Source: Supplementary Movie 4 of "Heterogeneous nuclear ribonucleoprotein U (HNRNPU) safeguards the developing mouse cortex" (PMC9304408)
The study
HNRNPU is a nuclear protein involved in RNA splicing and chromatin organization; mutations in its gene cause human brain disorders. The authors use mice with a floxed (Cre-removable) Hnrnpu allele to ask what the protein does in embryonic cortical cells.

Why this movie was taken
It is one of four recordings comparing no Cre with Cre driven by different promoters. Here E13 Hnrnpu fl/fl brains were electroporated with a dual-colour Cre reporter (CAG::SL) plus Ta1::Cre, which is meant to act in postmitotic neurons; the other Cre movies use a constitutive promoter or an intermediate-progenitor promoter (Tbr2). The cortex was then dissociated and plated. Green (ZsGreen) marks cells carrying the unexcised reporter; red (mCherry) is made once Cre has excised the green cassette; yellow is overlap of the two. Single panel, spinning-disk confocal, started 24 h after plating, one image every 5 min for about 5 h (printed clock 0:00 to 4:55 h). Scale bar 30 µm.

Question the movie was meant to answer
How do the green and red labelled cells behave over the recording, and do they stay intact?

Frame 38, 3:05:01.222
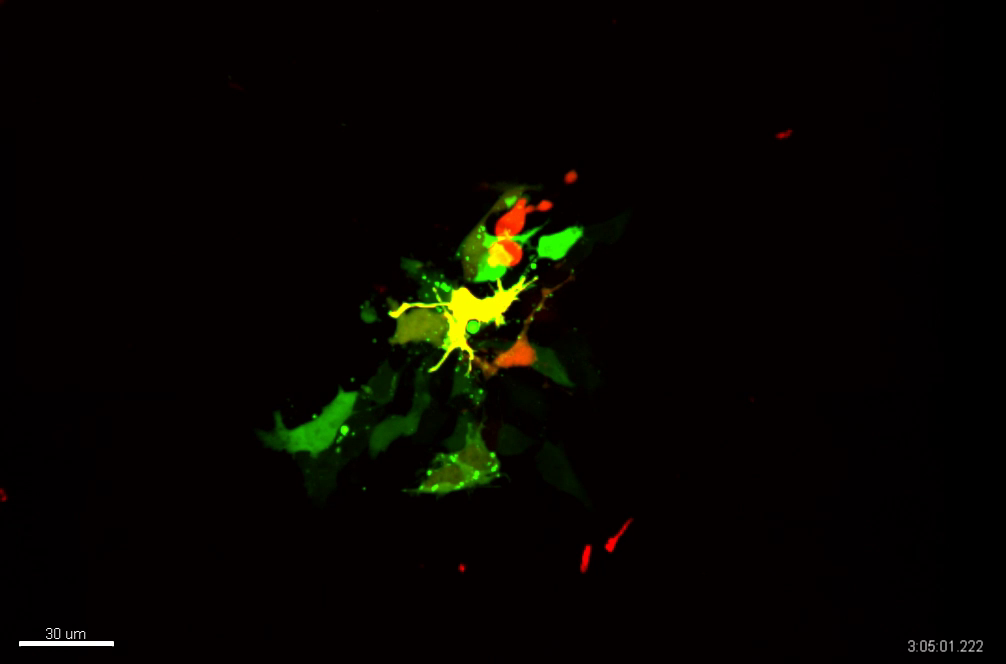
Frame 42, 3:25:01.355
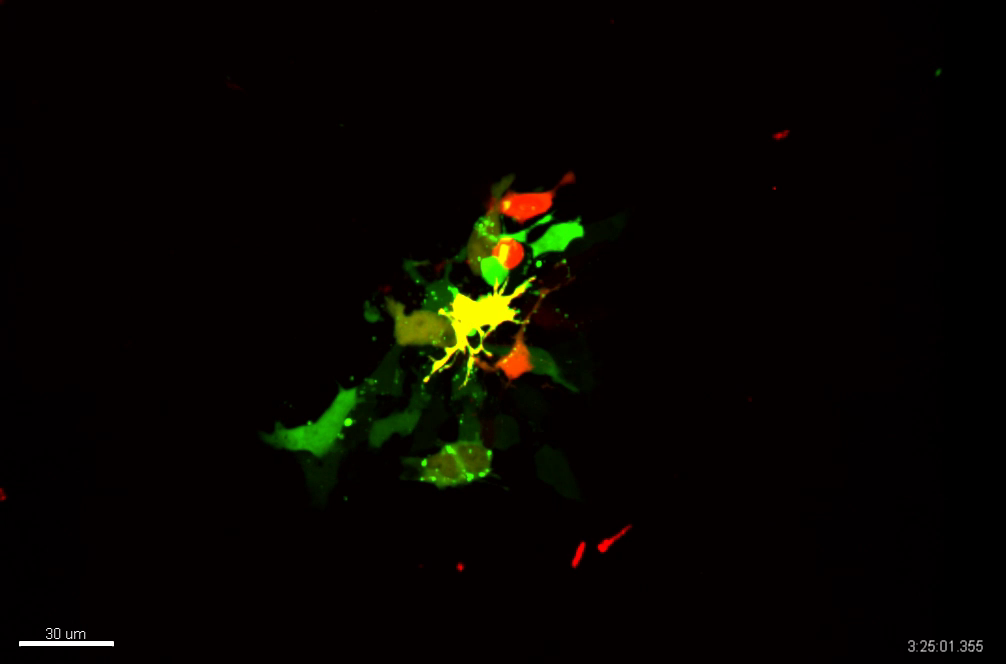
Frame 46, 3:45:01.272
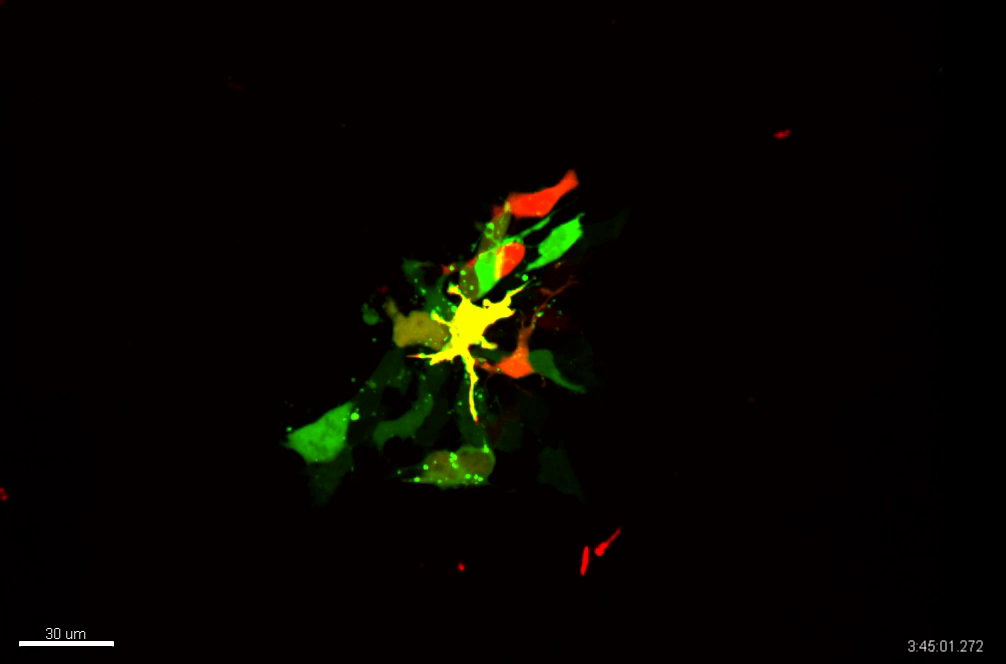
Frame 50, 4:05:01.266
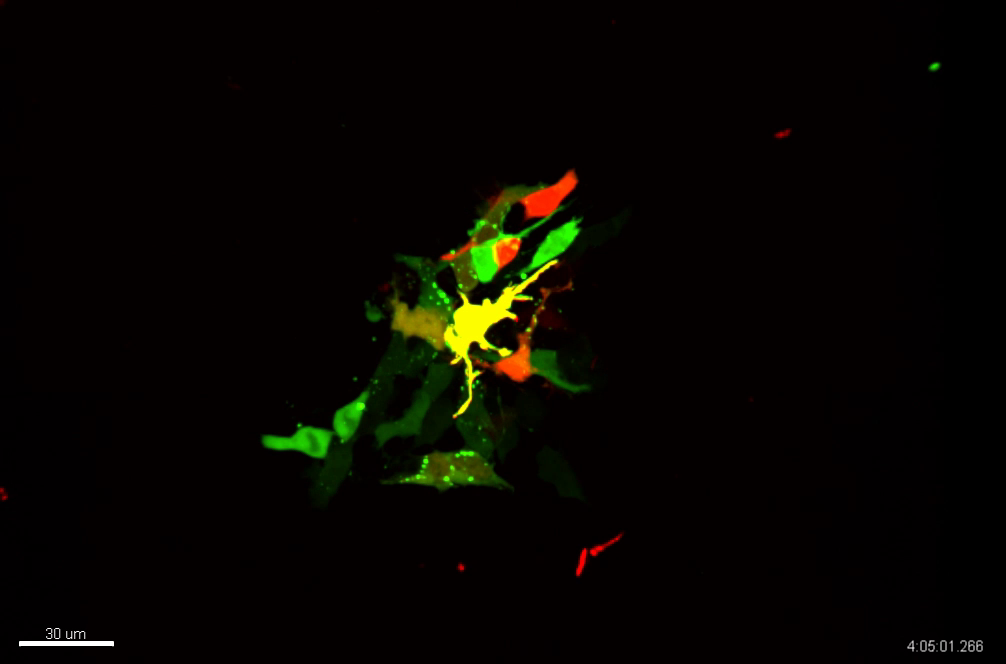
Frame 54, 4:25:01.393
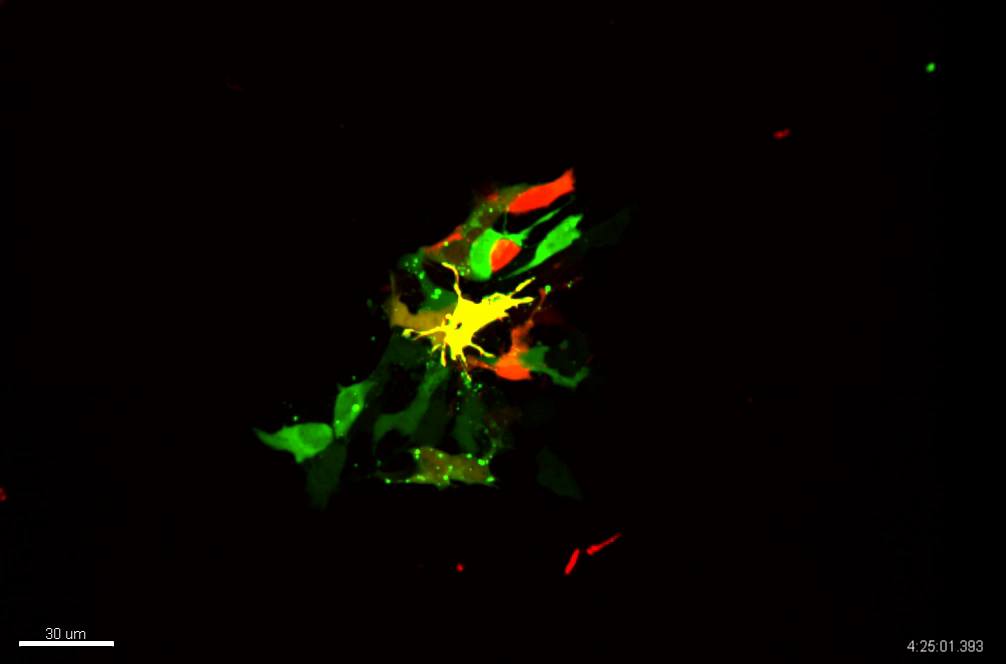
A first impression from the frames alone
Both daughters of a bipolar mCherry cell appear to re-use the mother's process sites. The mother had one process to an upper-right tip and another running left past the ZsGreen daughters. Before furrowing both thin or are withdrawn and the upper tip is stranded as a separate spot (2:50-3:05). Afterwards the upper daughter refills a blebbed neck to that same tip (3:10-3:45). The lower daughter stays a sphere, then has an mCherry process near where the mother's left process ran; faint mCherry is already there at 3:25-3:35. The stranded tip may therefore have stayed attached by a tether too thin to see, acting as a shape memory that gives each daughter one pole. Progenitor fibre inheritance through mitosis is known in tissue; one old pole per daughter in dissociated, Cre-active cells is an inference from one cell.

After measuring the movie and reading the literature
One daughter cell refills its mother's stranded tip
When one long red cortical cell divided in a dish, the tip of one of its arms stayed in place and was refilled by one daughter within about half an hour, while the other daughter grew an arm on the same side as the mother's second arm but not in the same place.

The claim that both daughters re-use the mother's process sites is supported at one pole of one red cell. A stranded tip that is rejoined and refilled was seen in 1 of 4 divisions examined, and the tether meant to explain it could not be shown.

The red bipolar cell at the top of the cluster shortens, thickens and divides at about 3:05 without fully rounding. Its upper tip stays within about 2 um from 2:40 to 3:35, and debris drift is too small to explain that. The link between tip and cell stands clear of side-band background until 2:50. It cannot be told from background at 2:55 and 3:00, is unreadable at 3:05 and is clear again at 3:10. Neighbouring cells and debris show no matching dip, so a general focus change is unlikely. The upper daughter fills the link by 3:40 and ends there for the rest of the movie. Against a persistent tether, her first neck points about 12 um from the tip.

The lower pole does not repeat this. The mother's left process had advanced only after 0:55, was withdrawn before furrowing and left no spot. The lower daughter's process first lies about 7 um from the old tip and ends about 16 um away, over different neighbours. The two share only a side, the one facing away from her sister.

Other divisions give mixed evidence. A ZsGreen cell at lower left in this movie withdraws its left process completely, with zero signal at the old tip for three frames; its daughter then returns to within about 1 um of that position and later grows past it, and the other daughter holds the opposite end. So both ends can be re-occupied without a visible stranded tip and in a cell without an excised reporter. Free-side geometry or an unseen footprint could do this. In Movie 2 a probable division leaves stranded pieces that the round daughters do not refill by the end. The first ZsGreen division in Movie 4 could not be scored. No division was recognised in coarse screens of Movies 1 and 3.

The source paper uses this movie for survival; its text and Fig. 2 do not report the division. Known biology covers each part: retraction fibres guide daughters into the mother's footprint (PMC7614879), elongated cells can divide without rounding (PMC7619237), and daughters may regrow processes at new positions (PMC5290330). I read this as a new case of known behaviour, seen in one cell. Mechanism, and any role of Cre or HNRNPU, are untested.

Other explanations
1. True severing, then chance contact with an adherent fragment: about 25-30%. For: no readable link at 36-37 and the first neck off-axis by 12 um. Against: collinear reconnection within 5 min of furrowing. Movie 2's stranded pieces were never refilled by frame 60, so stranding alone does not ensure refilling.
2. Free-side geometry without memory: about 75-80% for the lower process. Each daughter's open side faces away from her sister. The ZsGreen division supports this: its left process vanishes completely (0.0 signal at 46-48) yet the daughter returns within about 1 um. That same case also fits an invisible adhesive footprint or dim fibre, so it does not exclude memory in that cell.
3. Left streak belongs to another cell: about 10%; not continuously joined to the lower daughter at 41-45, and the upper daughter has a left-down process at 43-45.
4. Two stacked cells, no division: under 5%; furrow and bridge seen, no nuclear label.
5. Focus or display artefact: about 5%. Measured at frames 33-39: orange soma 149-170, olive cell 60-86, green edge sharpness 68-75, debris peak 150-179, with no dip matching the lost tether. A thin tether leaving the focal planes is still possible.
6. Cre or HNRNPU effect: cannot tell. A ZsGreen cell re-occupies its ends too, and ZsGreen does not prove absence of Cre.

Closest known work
Nearest: PMC7614879 (opened). Retraction fibres keep mitotic cells tethered and guide daughters back into the mother's footprint. Same: fixed tip, daughter returns. Differs: MCF10A epithelial cells; here one pole of one mouse cortical cell, tether unproven.
PMC7619237 (opened). Isomorphic division: elongated cells keep shape through mitosis, often giving unequal daughters; mouse E12.5 forebrain progenitors shown on micropatterns with ROCK inhibitor. Same: incomplete rounding, unequal daughters. Differs: no ROCK inhibitor in this movie's description, and processes partly withdraw.
PMC5290330 (opened). Human neuroepithelial cells retract the basal process (40/40) and both daughters regrow one, often at a position distinct from the mother's; radial glia keep the fibre. Differs: slices and organoids.
PMC4931277 (abstract only). Shape memory biases fate despite rounding.
Left as new: only the setting, a dissociated mouse cortical cell with one pole retained and the other replaced.

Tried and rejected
Both-daughter site re-use in the red cell: rejected by tip tracking. Persistent visible tether: not supported at 36-37, unreadable at 38. My earlier statement that neighbours do not dim had not been measured; it now has been. My earlier screen missed a ZsGreen division at lower left in Movie 4; it speaks against a simple no-re-use rule and is now included. First ZsGreen division (frames 4-6): mother rounds fully, her corner overlaps the yellow cell's process, old tip not scoreable. Movie 1's pair at frames 10-19 was already two cells that round and are gone by 21. First debris boxes were misplaced (redone in 10); a check tested an import. Area measure fails at frames 31-34 (mask cuts the overlap); the ZsGreen area measure sometimes merges the daughters. Searches in checks gave nothing closer.

